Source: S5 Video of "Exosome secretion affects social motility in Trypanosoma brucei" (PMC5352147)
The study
The authors work with the procyclic (insect-stage) form of the parasite Trypanosoma brucei. Placed on semi-solid agarose, these cells can show group behaviour called social motility, in which radial projections form from a central colony. The authors test whether vesicles released by stressed parasites influence this behaviour.

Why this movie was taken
It is the untreated comparison for a set of movies in which intact or damaged vesicle preparations, or cell lysate, were placed near the tip of a projection. Here, wild-type cells (Lister 427 procyclic) are on the plate and nothing is described as added. Parasites in this set were followed from about 72-80 h after plating, at room temperature, on an Olympus IX81 microscope. Single greyscale panel; no fluorescent marker is described. The printed clock runs from 00:00 to 04:58 hrs over 60 frames, so about 5 min per frame if evenly spaced. Scale bar 200 µm. The paper does not identify the small marks on the surrounding surface or the dark mark near the top.

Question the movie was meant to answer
What do the edge and shape of an untreated wild-type projection do over about five hours, if anything?

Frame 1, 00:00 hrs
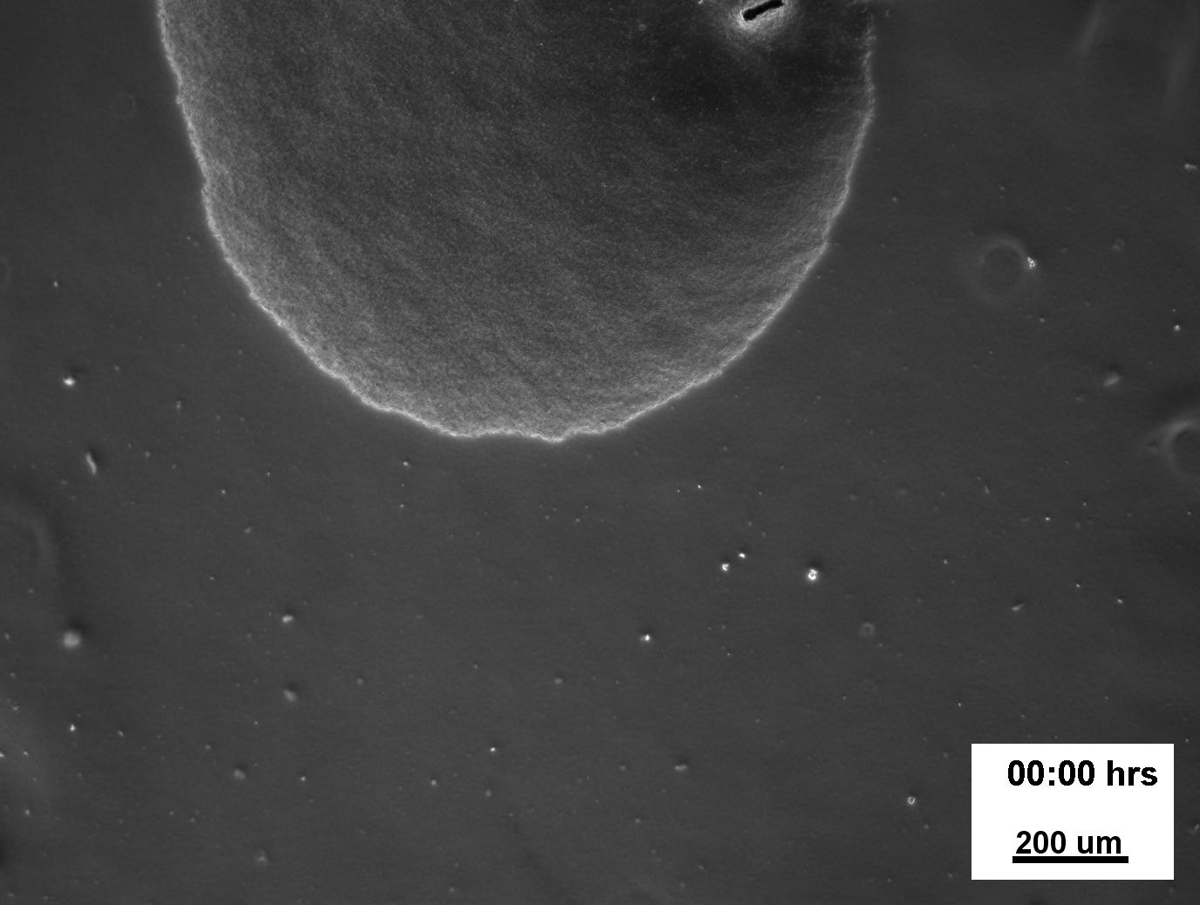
The rounded lobe is the tip of a projection of procyclic *Trypanosoma brucei*, a dense community of flagellates rather than a tissue. Each cell is roughly 20 µm long and swims by beating a flagellum attached along its body. In other work, these cells on semi-solid agarose hold together in a thin fluid layer, and groups at the colony edge advance as radial projections. Advance probably combines flagellar pushing against the fluid boundary, drawing of water from the gel, and continued division. Projections are also known to avoid one another and to respond to pH gradients that the parasites make themselves, so the tip can act as a collective sensor. The wider study asks whether vesicles from stressed cells alter that behaviour; with nothing added, this tip gives the baseline.

At the start the projection is already well formed, over 1 mm wide, and packed with cells that give its interior a fine, streaked grain. Its continuous, sharply refracting margin suggests the community is held in by a fluid edge, perhaps with cells crowded against it. Small scallops along the front may be local groups pressing outward. No stream of cells leaves the front, and open agarose lies ahead. One frame cannot show whether the tip is advancing.

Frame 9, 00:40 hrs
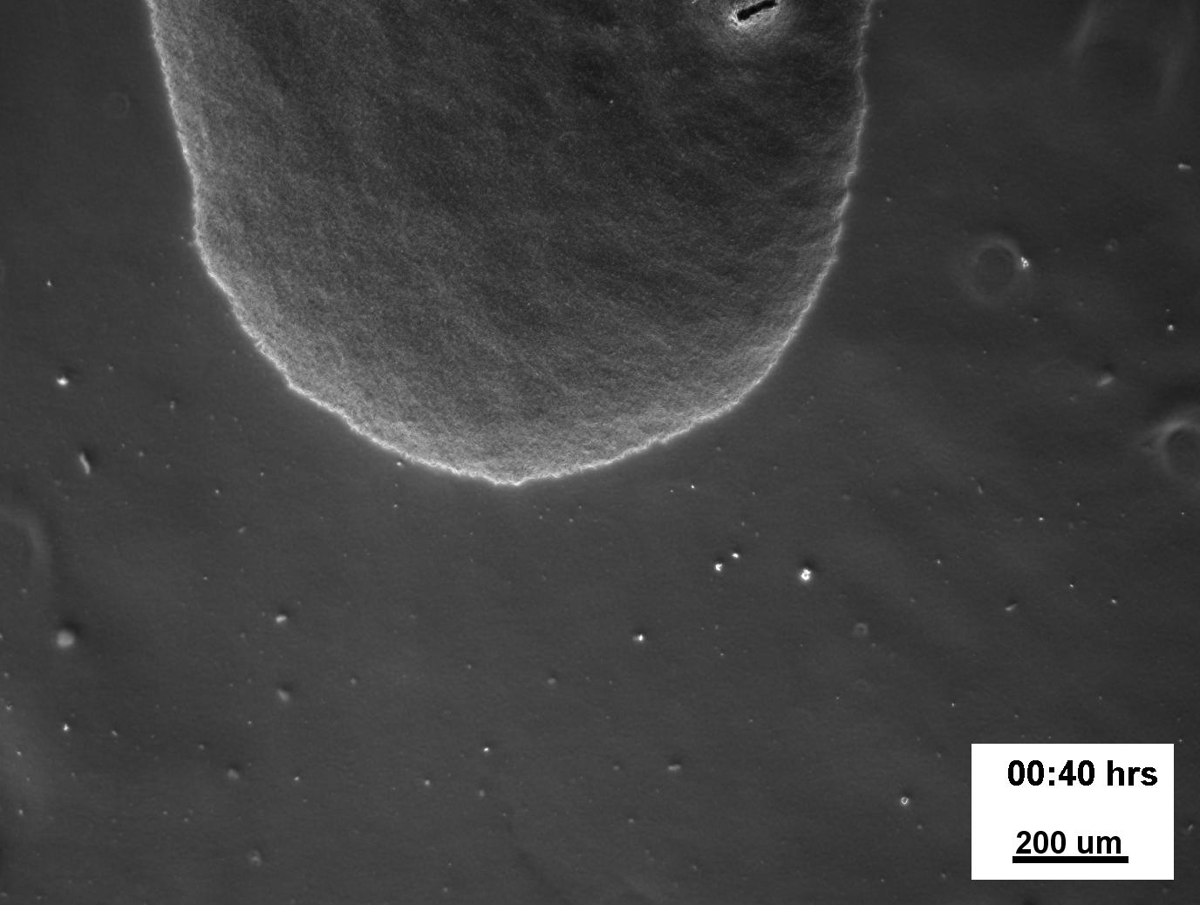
The projection is advancing: measured against the fixed marks on the agarose, its tip moves about 75 µm onto open gel in 40 min, or nearly 2 µm/min. The shoulders push out almost as far, about 60 µm, while the rear flanks hardly move, so the community lengthens as its cap fills out and its rear width stays the same. Something therefore favours movement around the whole cap, perhaps cell crowding, local wetting of the gel or weaker self-made inhibitory cues ahead.

In other work single procyclic cells swim at up to 20-40 µm per second, and the migration speed of a group does not depend directly on that speed (PMC7987620), so swimming speed probably does not set this pace. More likely the fluid boundary limits it, yielding as many flagellates push and the gel is wetted. Cells arriving from behind and division could keep the tip filled, but neither is resolved here.

The fine scallops are replaced by new ones from one image to the next, within about 5 min, consistent with brief local pushes rather than stable leader groups. The interior becomes darker and more streaked, possibly as cells redistribute or the layer thins. The margin remains continuous, with no visible cells escaping.

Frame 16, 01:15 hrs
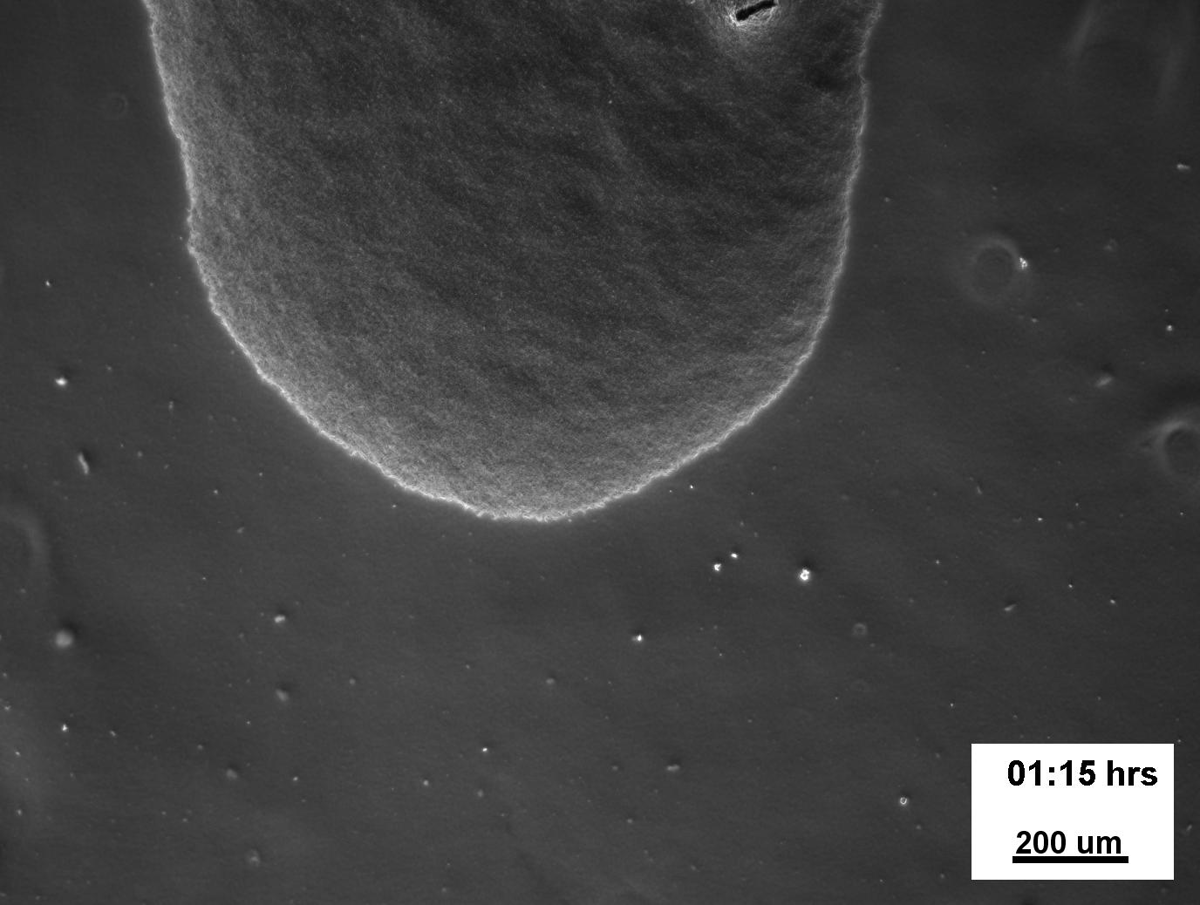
The projection keeps extending at its earlier pace. Its tip gains about 60 µm in 35 min (roughly 1.8 µm/min), with no clear pause or surge. Such steadiness fits continuous pushing by many flagellates against a slowly yielding fluid edge, rather than occasional bursts by a few leaders, although gel wetting alone could also keep the pace even.

Both shoulders move outward while most of the rear flanks barely shift, so growth stays concentrated around the cap. The advancing margin covers a tiny surface mark without visible deflection, and the community stays cohesive, with no cells seen leaving it.

A paler zone behind the front travels with it, perhaps because cells accumulate there, though the sloping fluid edge could produce the same contrast. Deeper inside, the streaks rearrange between successive images, consistent with cells moving and realigning within minutes. That rearrangement is too fast at this sampling to show whether cells flow toward the tip. The earlier interior darkening does not clearly continue, so it is weak evidence for thinning.

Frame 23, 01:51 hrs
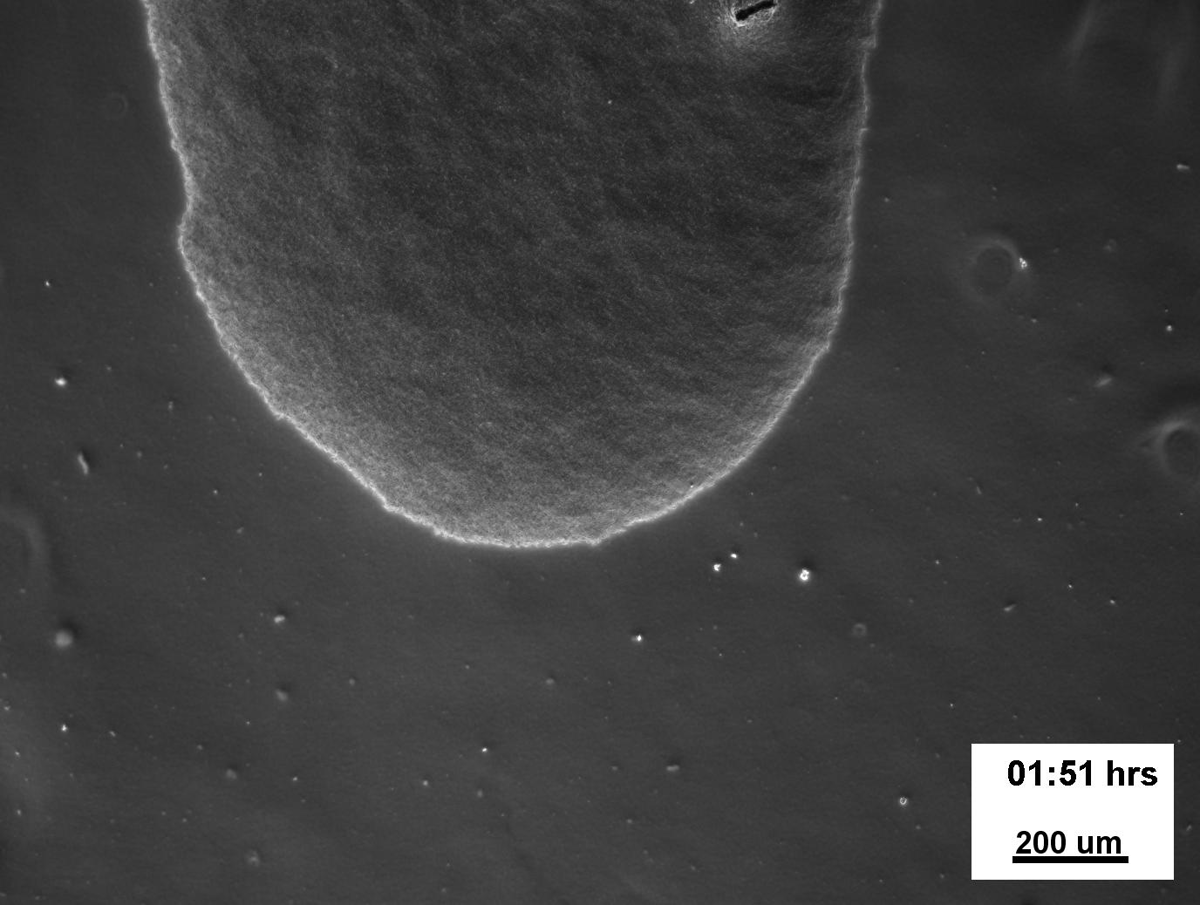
The projection keeps advancing but more slowly: its tip gains about 50 µm in 36 min, or roughly 1.3 µm/min against 1.8 before. The shoulder on the side of the dark mark pushes out by a similar amount and the front broadens slightly, so the community may be spreading its advance over more edge rather than losing drive. A falling supply of cells or fluid from behind could also slow the tip, and so could normal variation.

On the opposite flank, the margin touches a tiny surface mark at about 01:26 through a narrow point, and by 01:31 it stands out as a corner there, about 15 µm ahead of a notch that stays put. Probably the fluid edge wets the mark and is drawn onto it, after which flagellates and fluid fill in behind and the corner rounds into a bulge. The edge beside it may be held on the gel, but in other work cells along the flanks of projections move freely out and back (PMC2813273), so a fixed barrier is unlikely to set the width.

At the front, another small mark is reached and covered with no lasting indentation, so not every mark shapes the edge. Small scallops still come and go and no cells visibly escape, supporting cohesive advance without stable leader groups.

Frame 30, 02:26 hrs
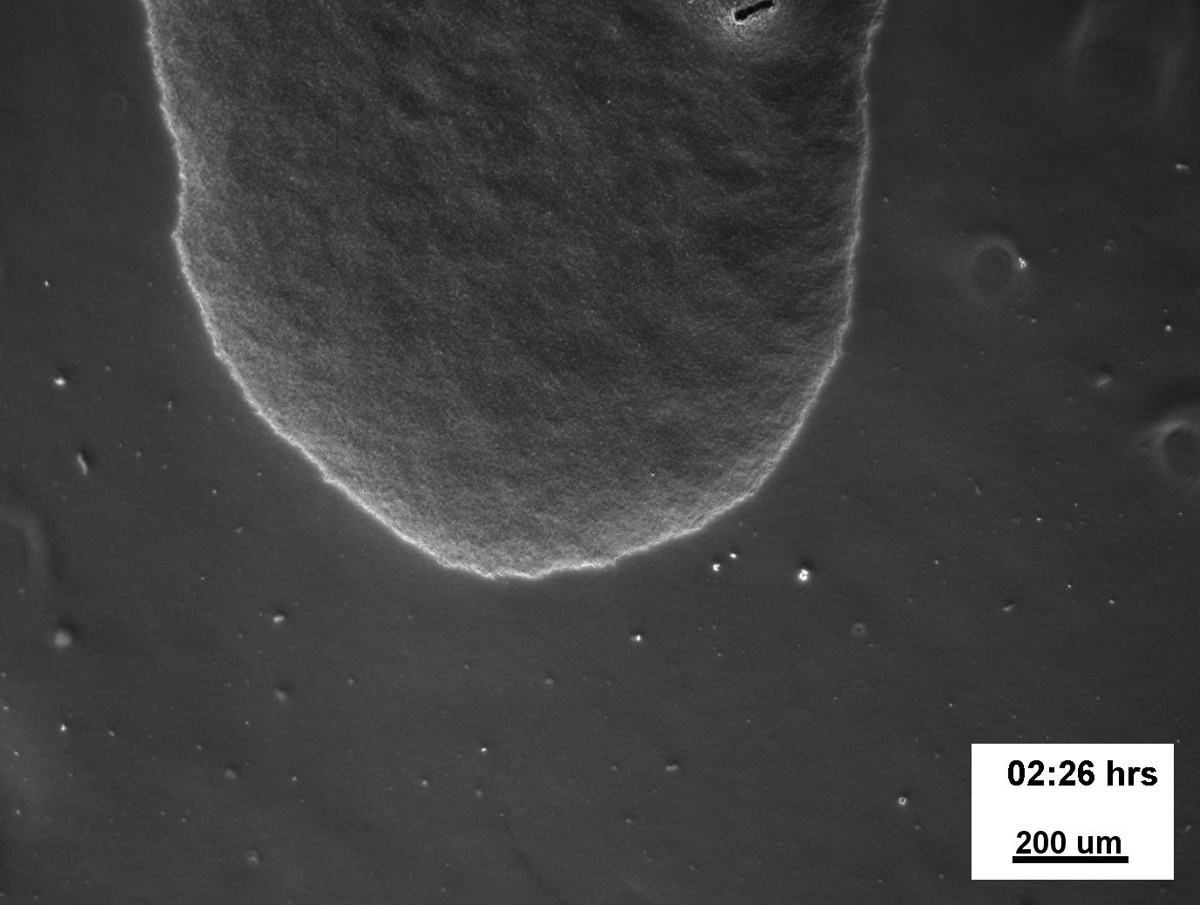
The projection keeps advancing, gaining about 50 µm at the tip in 35 min (roughly 1.5 µm/min). The earlier slowing therefore has not progressed, which argues against a steadily failing supply of cells or fluid. Growth has become lopsided: the shoulder on the side of the dark mark advances about as far as the tip, while the opposite shoulder gains perhaps 20 µm. Local differences in pushing, crowding or gel wetting could each cause this without an outside cue.

A speck just inside the front offers a hint of internal transport. It is probably the mark engulfed earlier, and it drifts steadily along the cap toward the midline at about 2 µm/min while the margin moves on and marks outside stay fixed. Swimming cells may be jostling it, or slow fluid flow may be carrying it; one particle cannot map a community-wide current.

The flank notch becomes shallower as its margin creeps outward, so any pinning there is probably temporary. The community stays cohesive.

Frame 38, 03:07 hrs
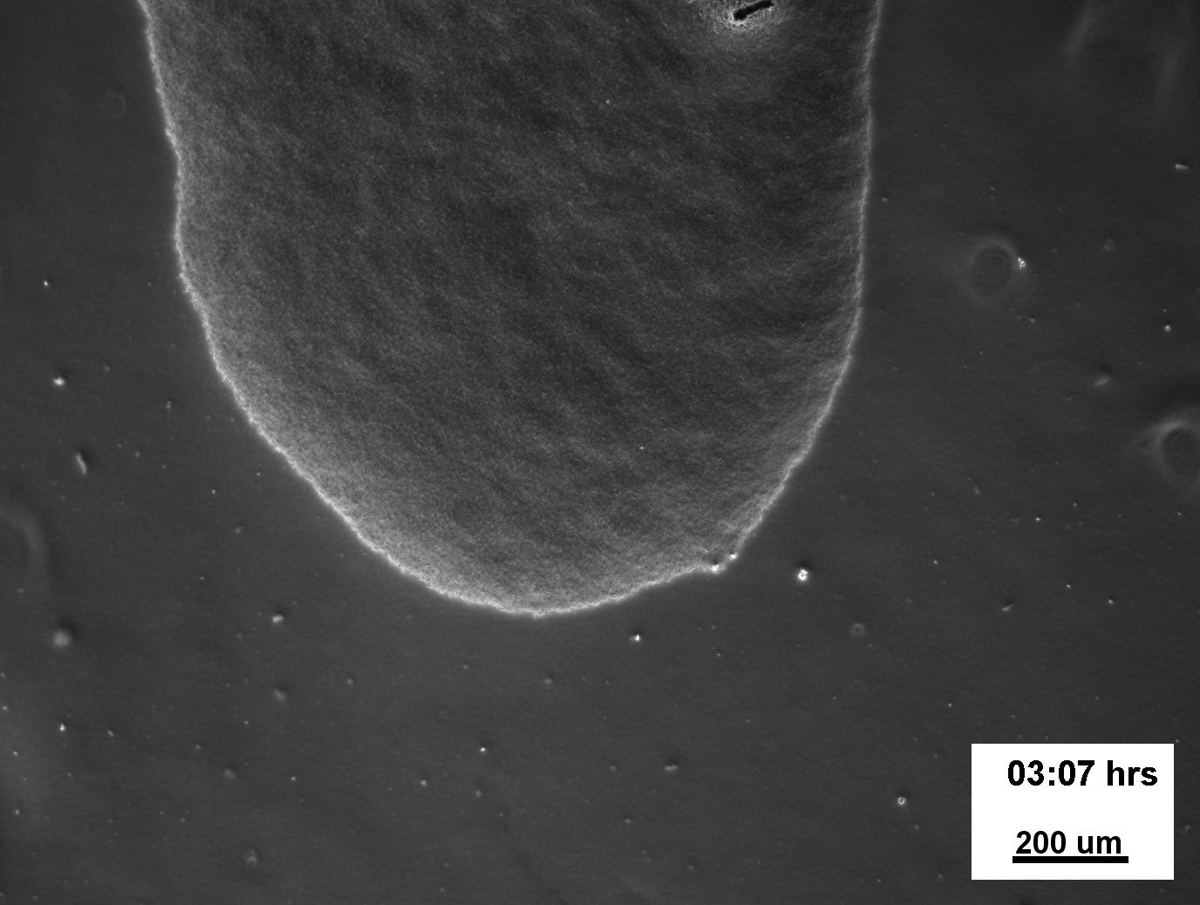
The projection keeps extending, its tip gaining about 65 µm in 41 min (roughly 1.6 µm/min), so the drive behind advance is holding up. The lagging shoulder now gains about 30 µm, and the flank notch has nearly smoothed away, so whatever held the edge there was local and temporary.

Where the front meets a pair of surface marks, the margin closes the last gap faster than the tip moves, then forms a small corner around them. This repeats, on a larger scale, what happened on the flank at about 01:26. Probably the fluid wets the marks and its meniscus is drawn forward, a capillary effect needing no attraction of the parasites; chance flagellate pushing could also contribute.

The internal speck, assuming it is the same one, now drifts rearward by some 65 µm, then turns back by about 20 µm near the end. That weakens the idea of a steady current feeding the tip and fits jostling or shifting local flows. No cells visibly escape.

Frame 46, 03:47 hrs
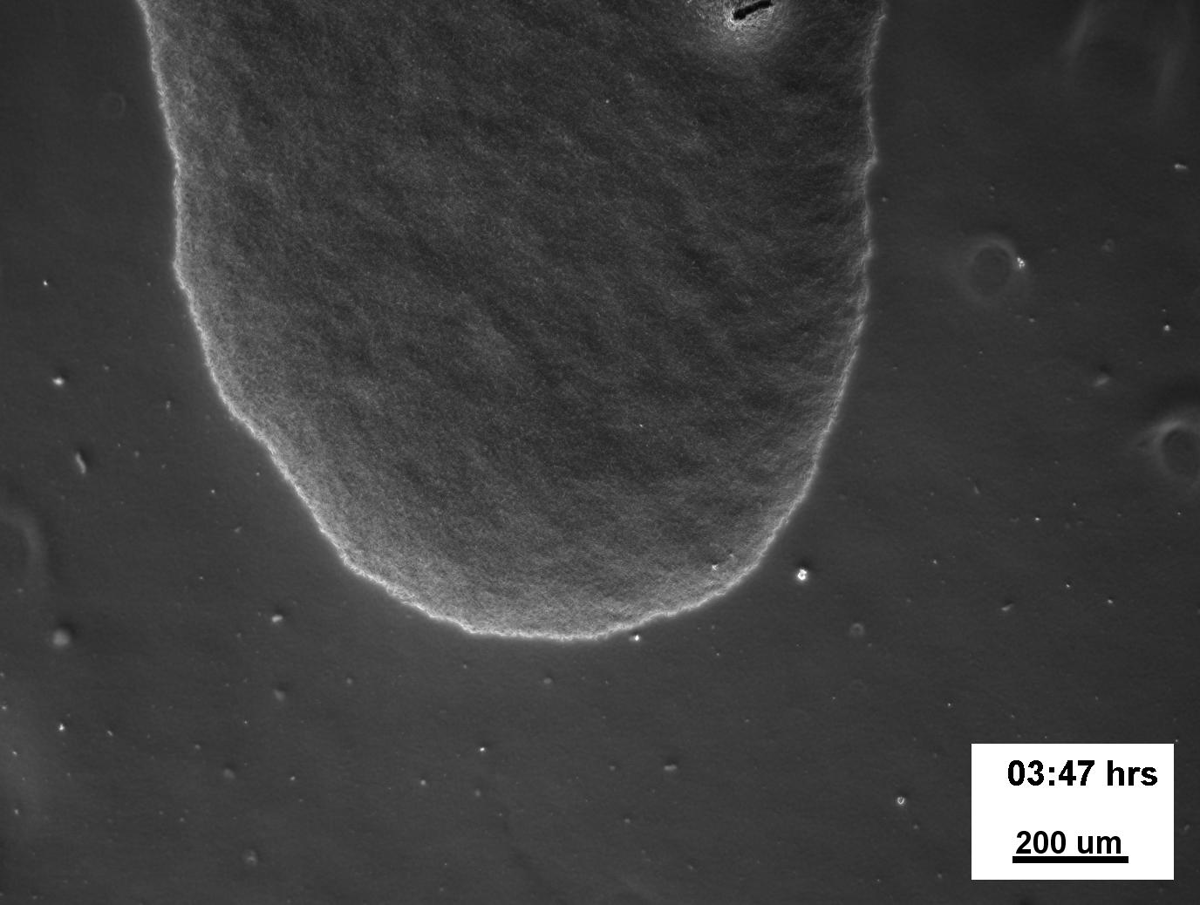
The projection now advances as much at its shoulders as at its tip, so its cap grows blunter. The tip gains only about 45 µm in 40 min (roughly 1.1 µm/min), slower than before but at a nearly even pace. Meanwhile the part of the lagging shoulder nearest the tip gains about 45 µm, matching the tip, though its outer part gains only about 25 µm; on the other side, the stretch between the tip and the engulfed pair gains about 55 µm. The community therefore keeps spreading but shifts where its edge yields, probably through local differences in flagellate crowding or gel wetting; a lasting loss of drive is not shown.

On the lagging side, part of the edge falls behind between two faster stretches, leaving a shallow dent, again suggesting local resistance, or local drawing of the edge beside it. The corner at the surface marks smooths away as the front engulfs them, so that distortion was temporary.

The engulfed pair stays fixed, but the internal speck hovers and then moves about 40 µm rearward as the tip advances. It is probably loose in moving cells or fluid, and offers no support for steady tipward flow. The margin remains continuous.

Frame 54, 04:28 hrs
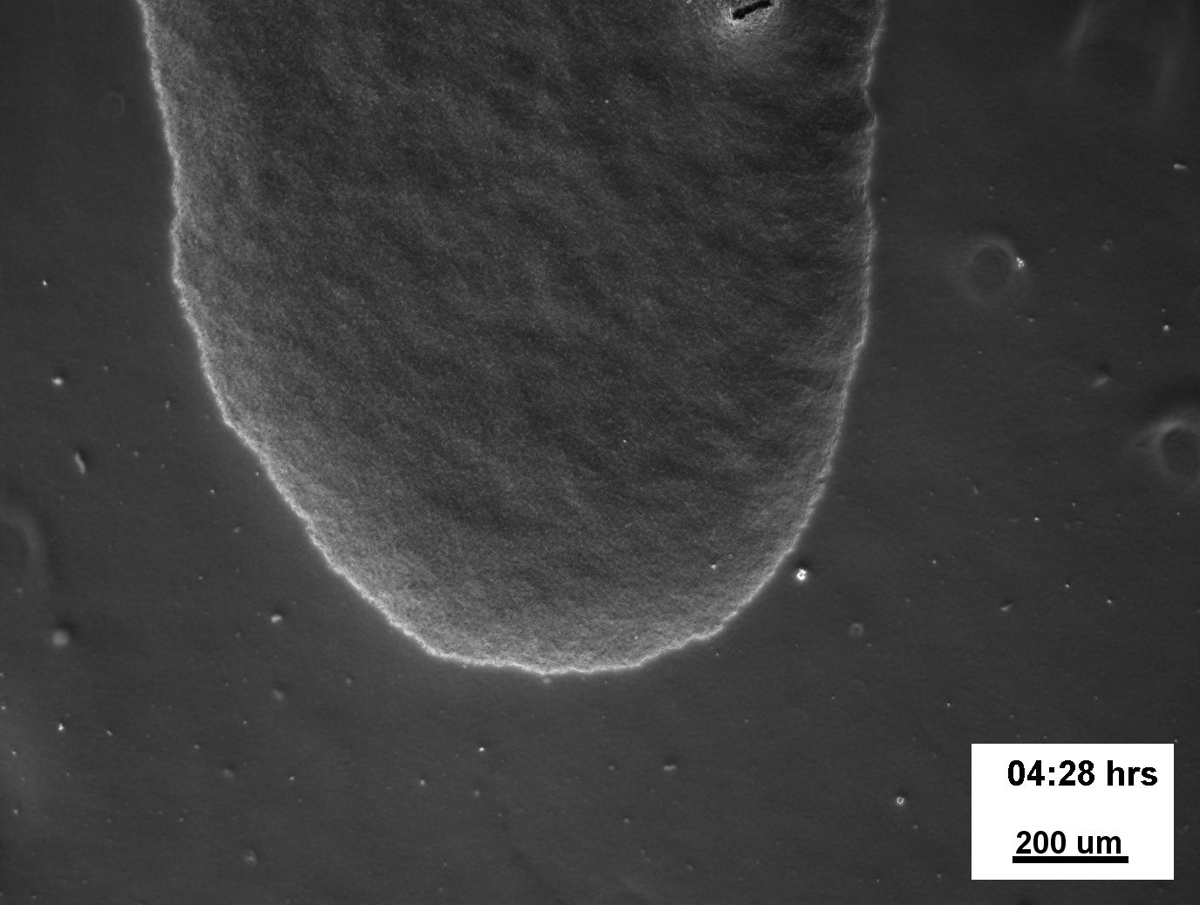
The projection regains its pace at the tip, gaining about 60 µm in 41 min (roughly 1.5 µm/min), so the slower advance before was temporary and the community shows no lasting loss of drive. The front between the tip and the bright surface mark gains just as much, but the shoulder facing that mark closes only about 35 µm and is still some 50 µm short of it. The opposite flank gains about 20 µm and straightens, leaving the cap lopsided again. Growth thus keeps shifting around the front, probably with local differences in flagellate crowding or gel wetting.

Within the first 5 min the front reaches a small mark and sharpens into a corner there, which rounds off within about 15 min as the mark is engulfed. This repeat of the earlier distortion strengthens the case for capillary wetting of surface particles, though cells pushing nearby could still contribute.

The internal speck, if still the same one, drifts slightly rearward, then about 45 µm tipward over 20 min. Such reversals fit shifting local flows or jostling by swimming cells. The margin stays continuous, with no cells visibly escaping.

